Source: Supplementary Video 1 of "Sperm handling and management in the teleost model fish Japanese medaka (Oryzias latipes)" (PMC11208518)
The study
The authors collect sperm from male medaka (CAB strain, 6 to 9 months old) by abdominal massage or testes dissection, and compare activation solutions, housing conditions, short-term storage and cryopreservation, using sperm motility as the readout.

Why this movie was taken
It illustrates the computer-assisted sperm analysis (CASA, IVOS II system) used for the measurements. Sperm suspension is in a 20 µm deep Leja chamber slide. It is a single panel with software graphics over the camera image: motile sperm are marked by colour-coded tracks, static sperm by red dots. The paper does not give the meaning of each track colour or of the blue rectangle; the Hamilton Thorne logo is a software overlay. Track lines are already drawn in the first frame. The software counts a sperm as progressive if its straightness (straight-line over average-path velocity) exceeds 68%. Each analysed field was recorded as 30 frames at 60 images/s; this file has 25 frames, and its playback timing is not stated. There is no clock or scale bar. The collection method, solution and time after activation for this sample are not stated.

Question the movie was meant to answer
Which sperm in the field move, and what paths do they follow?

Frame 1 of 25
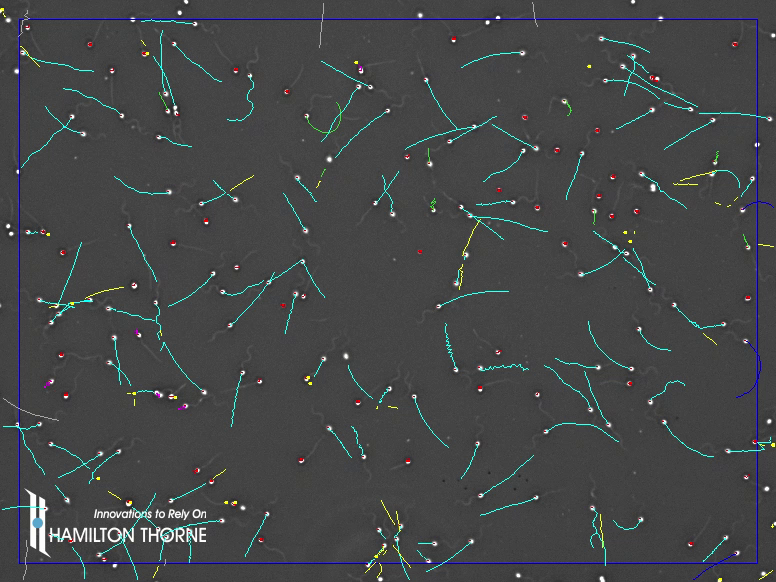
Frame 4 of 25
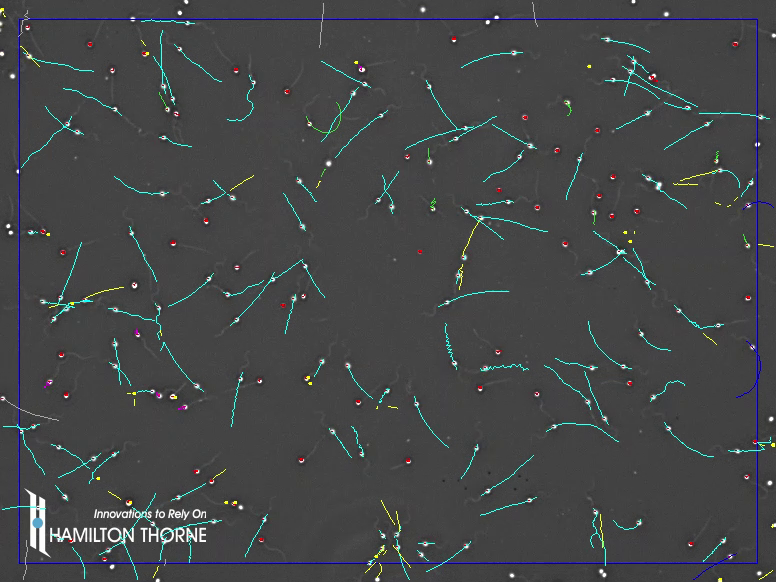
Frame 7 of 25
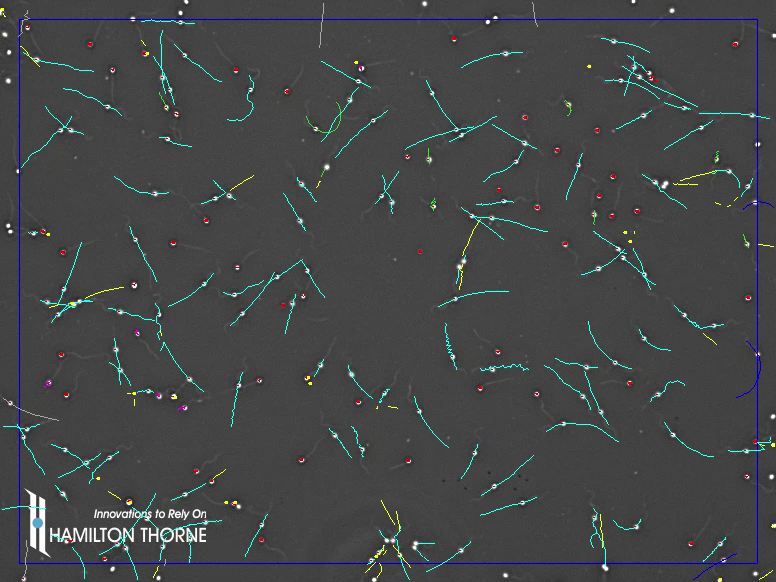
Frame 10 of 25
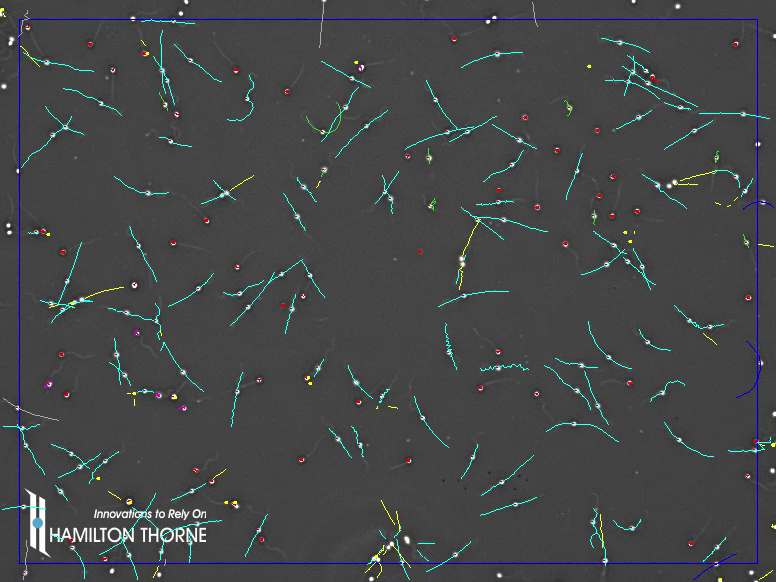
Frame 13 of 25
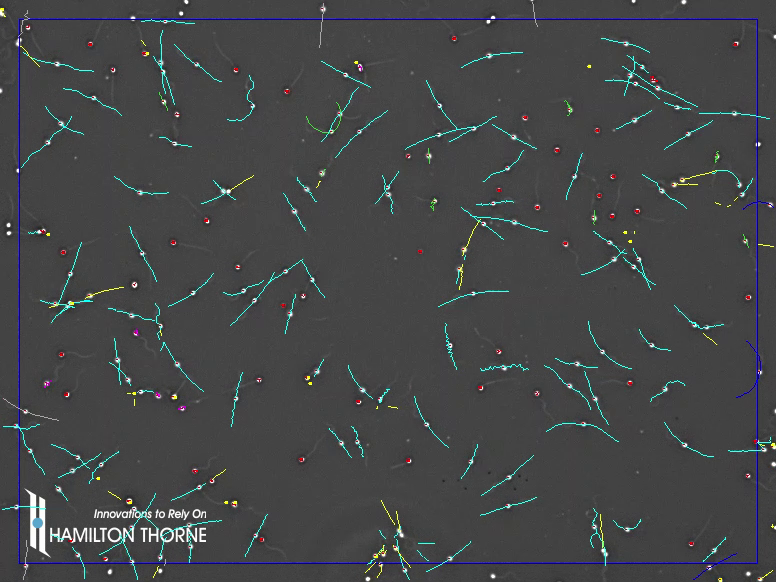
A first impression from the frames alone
A circling sperm appears to count as progressive because contact cuts its path in two. The hooked sperm first swims right, turns down by about frame 13, overlaps a slower sperm at frames 15 to 21, and the faster head leaves toward the left. If that head is the same cell (speed and continuing clockwise bend support this), it turned through roughly 180° in 0.4 s at near-constant curvature and speed. By my rough estimate its net displacement is under half its path length, below the 68% straightness limit. Its first fragment is only about a quarter-turn and is drawn in the same style as ordinary straight swimmers. Two points follow. The turning is intrinsic to its flagellar beat, since it continues through a contact. Identity loss at contacts can also raise straightness, so crowding may inflate progressive motility rather than only lose counts. The notes mention split tracks but not this direction of bias.

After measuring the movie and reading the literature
Cut track makes a circling sperm look progressive
One sperm swimming in a circle was drawn in the colour that seems to mark forward swimmers because the software lost it when it met another sperm partway round, while a near-identical circling sperm that was never lost was drawn in a different colour.

What cannot be tested comes first. There is one movie, no exported table, no colour key and no second density. The wider claim, that crowding inflates progressive motility, is untested across densities, and within this field the numbers mostly go against it.

Sperm that beat asymmetrically swim in circles, and the authors' software is meant to exclude them from 'progressive' by requiring straightness above 68%. Did one circling cell escape this rule because it met a neighbour?

The hooked cell follows a very regular arc (radius 16.8 px, scatter 0.19 px) at about 3.0 px/frame; its partner moves nearly straight at about 1.7 px/frame. Both cyan tracks stop at frame 14, as the head images meet. By eye, no detection is drawn at frames 15-16, the merged blob is a new yellow object at 17-19, and two yellow fragments start at 23. The head that leaves to the left keeps the fast cell's speed and lies within 1.0 px of the circle extrapolated from before the contact; the other keeps the partner's speed and drifts up to 3.7 px off it. The joined path has straightness 41%, the fragment 81%. Swapped identities would still give 58%.

The best evidence is a control the first reader did not use. Another sperm in the field circles with radius 17.0 px at 2.75 px/frame and is never lost. Its straightness is 49% and its track is green; its first 14 frames alone would have scored above 80%. The same path shape is green when whole and cyan when cut, one cell each. Cyan is therefore very probably 'progressive', and the cut probably changed the label. Against this, one cyan track is almost stationary (0.24 px/frame) and one part-green track is straight.

Of 102 tracks that start cyan, 32 end early, 26 of them with another head within 9 px. Of the 21 that could be bridged, only this one changes class; the other 20 stay at 95% or more. Eleven could not be followed. Overlaps thus break many tracks here but almost never change the verdict, because few cells turn tightly enough.

Constant curvature through the event fits intrinsic turning, but a wall effect is untested and overlap in a 20 um chamber need not be physical contact.

The paper does not report this in its figures, supplement or the passages read. The nearest paper, PMC12912684, already says that fragmented tracks alter motility category; others report collision errors. What is left as new is the direction for circlers, shown by one matched pair: a small caution for samples rich in circling sperm.

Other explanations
(1) Swapped identities: about 3%. The cells would have to exchange speeds (3.0 with 1.7 px/frame) and headings during the merge, and the joined STR would still be 58%. (2) Cyan does not track progressivity: about 12%. The intact fast circler in green argues against it; the slow cyan track and the lack of a key argue for it. (3) The contact deflects the cell: about 3%. Curvature was constant before it and unchanged after it. This fits intrinsic turning, but a wall effect is untested, and in a 20 um chamber the heads may overlap in projection without touching. (4) The track was cut by the analysis rectangle: rejected; the cell stays at x<740, the line is at x=757, and the cut coincides with overlap. (5) Smoothing choice: rejected; 3-, 5- and 7-point averages agree. (6) Track cuts generally raise progressivity: not supported, 1 of 21 bridged cuts.

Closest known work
Nearest: PMC12912684 (opened). It says linking rules decide whether a sperm path is continuous or split into short tracks, which alters kinematics and motility category, and that overlaps in dense samples give spurious tracks and inflated motility metrics. Same mechanism; what is left as new is the direction for circlers (a cut arc passes the straightness limit) with a matched uncut control. PMC7692530 (keyword passages): donkey STR and LIN higher at 80 than 30 million/mL, and wrong trajectories from collisions and crossings; the density difference was linked mainly to a dilution effect. PMC11816302 (keyword passages): review, higher concentration affects progressive motility and kinematics through collisions and crossings. PMC12794671 (keyword passages): IVOS II at 60 fps; the CASA manual warns of tracking errors above 30 million/mL; CASA overestimated rapid progressive sperm by 8% against manual tracking; cut circles not named as cause. PMC12737012 (keyword passages): identity fragmentation and overcounting at overlaps. PMC9546881 and PMC5864867 (keyword passages): circular swimming as a simulated mode; data association through occlusion.

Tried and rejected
The automatic whole-field tracker swapped the two heads at the merge (58% STR), so identity was settled by two-blob fits. The bridged identities of the other 20 cut tracks were not checked by eye, and 11 cut tracks (3 at the edge, 1 of them the partner itself) could not be followed. A first count gave 31 of 103 cut; the stricter rerun gave 32 of 102. Automatic counting of detection marks failed. Of five fast tracks with a fitted turning rate above 170 degrees per 25 frames, two are the pair, two are 8-frame fragments with unreliable rates, and one is a continuous S-shaped path with no cut. Blue tracks were not used. The idea that yellow always means a restarted track is not clean: 5 of 19 yellow tracks start at f1 in my tracking. No colour key was found.

